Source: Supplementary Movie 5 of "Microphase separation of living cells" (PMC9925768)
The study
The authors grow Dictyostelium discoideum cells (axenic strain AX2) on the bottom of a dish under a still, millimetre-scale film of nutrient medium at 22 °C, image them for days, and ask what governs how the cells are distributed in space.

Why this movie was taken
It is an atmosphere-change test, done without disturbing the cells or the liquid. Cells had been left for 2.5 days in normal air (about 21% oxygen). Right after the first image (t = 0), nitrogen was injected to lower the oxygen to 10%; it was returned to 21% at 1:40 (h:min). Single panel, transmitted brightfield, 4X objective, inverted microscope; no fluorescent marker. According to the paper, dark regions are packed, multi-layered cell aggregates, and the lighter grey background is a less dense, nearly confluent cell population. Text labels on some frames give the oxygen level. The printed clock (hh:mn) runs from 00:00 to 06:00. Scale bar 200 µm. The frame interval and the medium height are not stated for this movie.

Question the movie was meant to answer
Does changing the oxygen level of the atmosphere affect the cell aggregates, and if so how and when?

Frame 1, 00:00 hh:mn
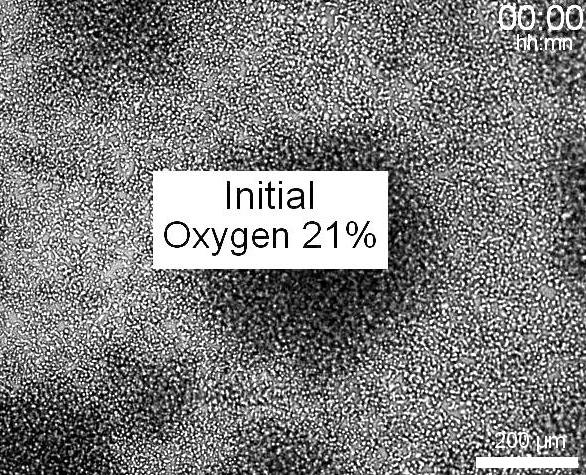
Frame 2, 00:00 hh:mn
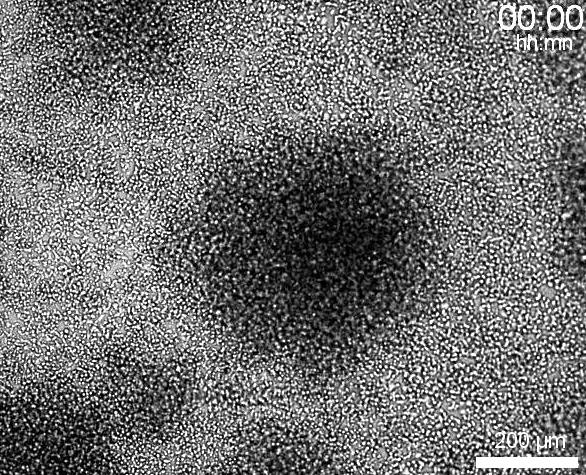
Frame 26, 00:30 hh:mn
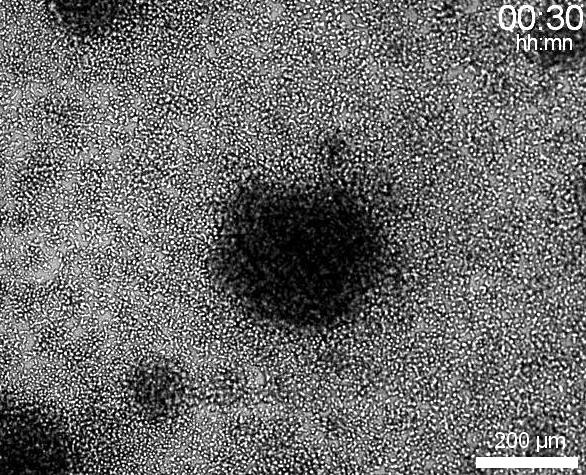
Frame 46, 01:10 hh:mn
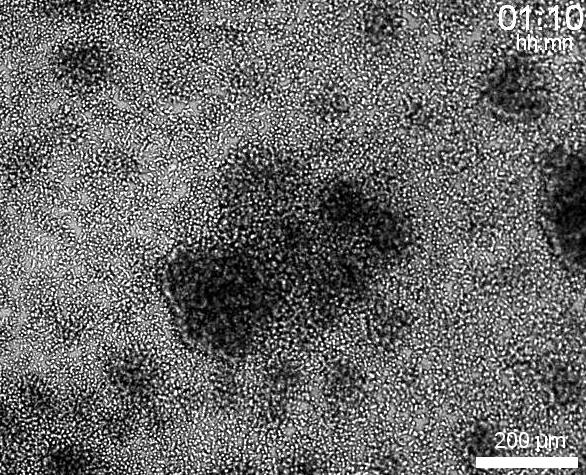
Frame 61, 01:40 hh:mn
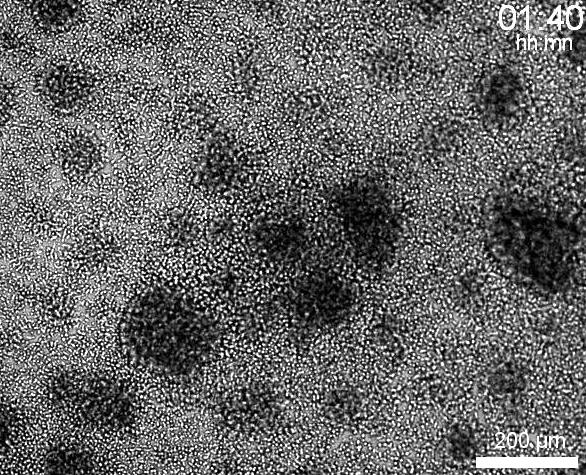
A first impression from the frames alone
Less oxygen first makes the aggregates contract and darken before they break up. Seen: between about 00:06 and 00:20 the central mound gets narrower, darker and steeper-edged while still whole, and neighbouring aggregates also become smaller and better defined. Established: Dictyostelium cells need oxygen, so deeper stacking should worsen supply at the base, and simple dispersal toward oxygen would be the expected first move. Inference: cells may climb toward better-oxygenated liquid, cohere more strongly or lose grip on the dish. The opposite sign of the first response is not explained by the background.

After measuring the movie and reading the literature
Oxygen drop makes amoeba mounds contract before splitting
In one filmed field, halving the oxygen above crowded amoebae made 5 of 5 measured mounds shrink and darken within about 20 minutes, the central one well before it split, and returning the oxygen made nearly all dark clumps pale and blur within 16 minutes.

What cannot be tested here comes first: there is no height map, no mock gas exchange and no second run, so thickening and cause stay open.

The amoebae sit under a still liquid film and get oxygen from above. In the authors' account crowded cells deplete it, and cells near anoxia move toward oxygen, which limits mound size. A drop in oxygen might then be expected simply to make mounds shed cells. The movie shows more than that.

From about 0:06 to 0:20 the central mound stays whole while its half-depth diameter falls from 404 to 331 um, reaching 321 um at 0:30. Its core darkens from grey 26-29 to 7 and its edge narrows from 106-112 to 65-70 um. All four measured neighbours shrink and darken too, making 5 of 5, though most touch the image border. The outer ring lightens while the next ring inward first darkens, as expected of an edge moving inward. The central mound breaks up later, from about 0:40 to 1:20.

Focus is the obvious worry. Background texture barely changes and nothing drifts. A real jump at 2:24 serves as a positive control: the same measures catch it easily, and it hardly changes mound darkness. In constant air, covered area never falls more than 4% in 20 min in Movie 4. The strongest support is the reverse step. Sixteen minutes after oxygen returns, 24 of 26 dark spots are paler and 25 of 26 softer-edged, against 12 and 12 of 26 in the preceding 16 min, all before the focus jump.

Some results pull the other way. The background darkens slightly, so some cells may leave. The darkest zone first grows before it shrinks. A few border aggregates pale again within half an hour. Darkening exceeds what displaced rim cells would give, on clipped and uncalibrated grey values, so optical effects probably contribute. The edge speed, about 2.6 um/min, is within reach of crawling cells, but whether they climb toward oxygen or let go of the dish is inference.

The paper already states that aggregates shrink and break, then regrow (a check and caption). New, as far as the search went, are the darkening and steepening before break-up and the rapid reversal. Still images partly agree: domains look paler at 39% oxygen and, in the thinner film, darker at 10-15%. The nearest other work describes hypoxic fragmentation of confined aggregates. It is a modest, real lead from one field; height imaging through both steps with a mock gas exchange would decide it.

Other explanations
(1) Focus or illumination change, about 8%: against - stable background texture and registration, the real jump at 2:24 has a small effect, and the change reverses with oxygen; for - background grey falls slightly, no z-data, and the jump fell on paler, flatter mounds. (2) Loss of rim cells to the background at constant packing, about 10% alone, likely as a contribution: for - the 250-300 um ring darkens (125 -> 117-120); against - core darkening, steeper edges, and the 150-200 um ring darkening before it lightens. (3) Gas flow, temperature or evaporation, about 10%: no mock control; both steps handled gas, so the reversal does not fully exclude it, though the signs are opposite. (4) Cell rounding or scattering alone: can darken, but does not move the outline inward at a fixed threshold; a likely contributor. (5) Ordinary fluctuation, <2%: Movie 4 covered area never falls over 4% in 20 min. Movie 1 shows up to -24% over an hour, but not 5 of 5 together in 20 min.

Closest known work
Nearest: PMC9925768 (the source; passages and figures opened) - same experiment, reports shrink, break and regrowth. What is left as new: the darkening and steepening while the mound is whole, and the rapid paling and softening on oxygen return. PMC8650612 (opened, passages): AX2 aggregates under hypoxic confinement fragment into small loose aggregates; same fragmentation, but starved, confined cells, and no initial contraction in the passages read; increasing compactness is reported there for the unconfined control. PMC8378850 (opened, passages): fast aerotaxis and aerokinesis at low oxygen in spreading colonies, not mounds. PMC10307954 (opened, passages): aerotaxis mechanism and cell speeds, no oxygen step on mounds. Searches on compaction, dewetting and hypoxia found nothing closer.

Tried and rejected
Focus drift (texture and registration, with the 2:24 jump as positive control). Single-threshold artefact (half-depth and fixed threshold agree). Chance fluctuation (Movies 4 and 1). Paling already under way before oxygen return: in the preceding 16 min only 12 of 26 spots paled, and some central ones did. Compaction as a general prelude to dissociation: under EDTA the 2nd-percentile grey goes 26 -> 22 and covered area 0.275 -> 0.268 before loosening, a slight change in the same direction but not a comparable contraction. Integrated darkness as cell mass rejected (uncalibrated, clipped). Radial edge width after 0:40 and threshold areas after 1:56 not used, because outlines are irregular or merge.

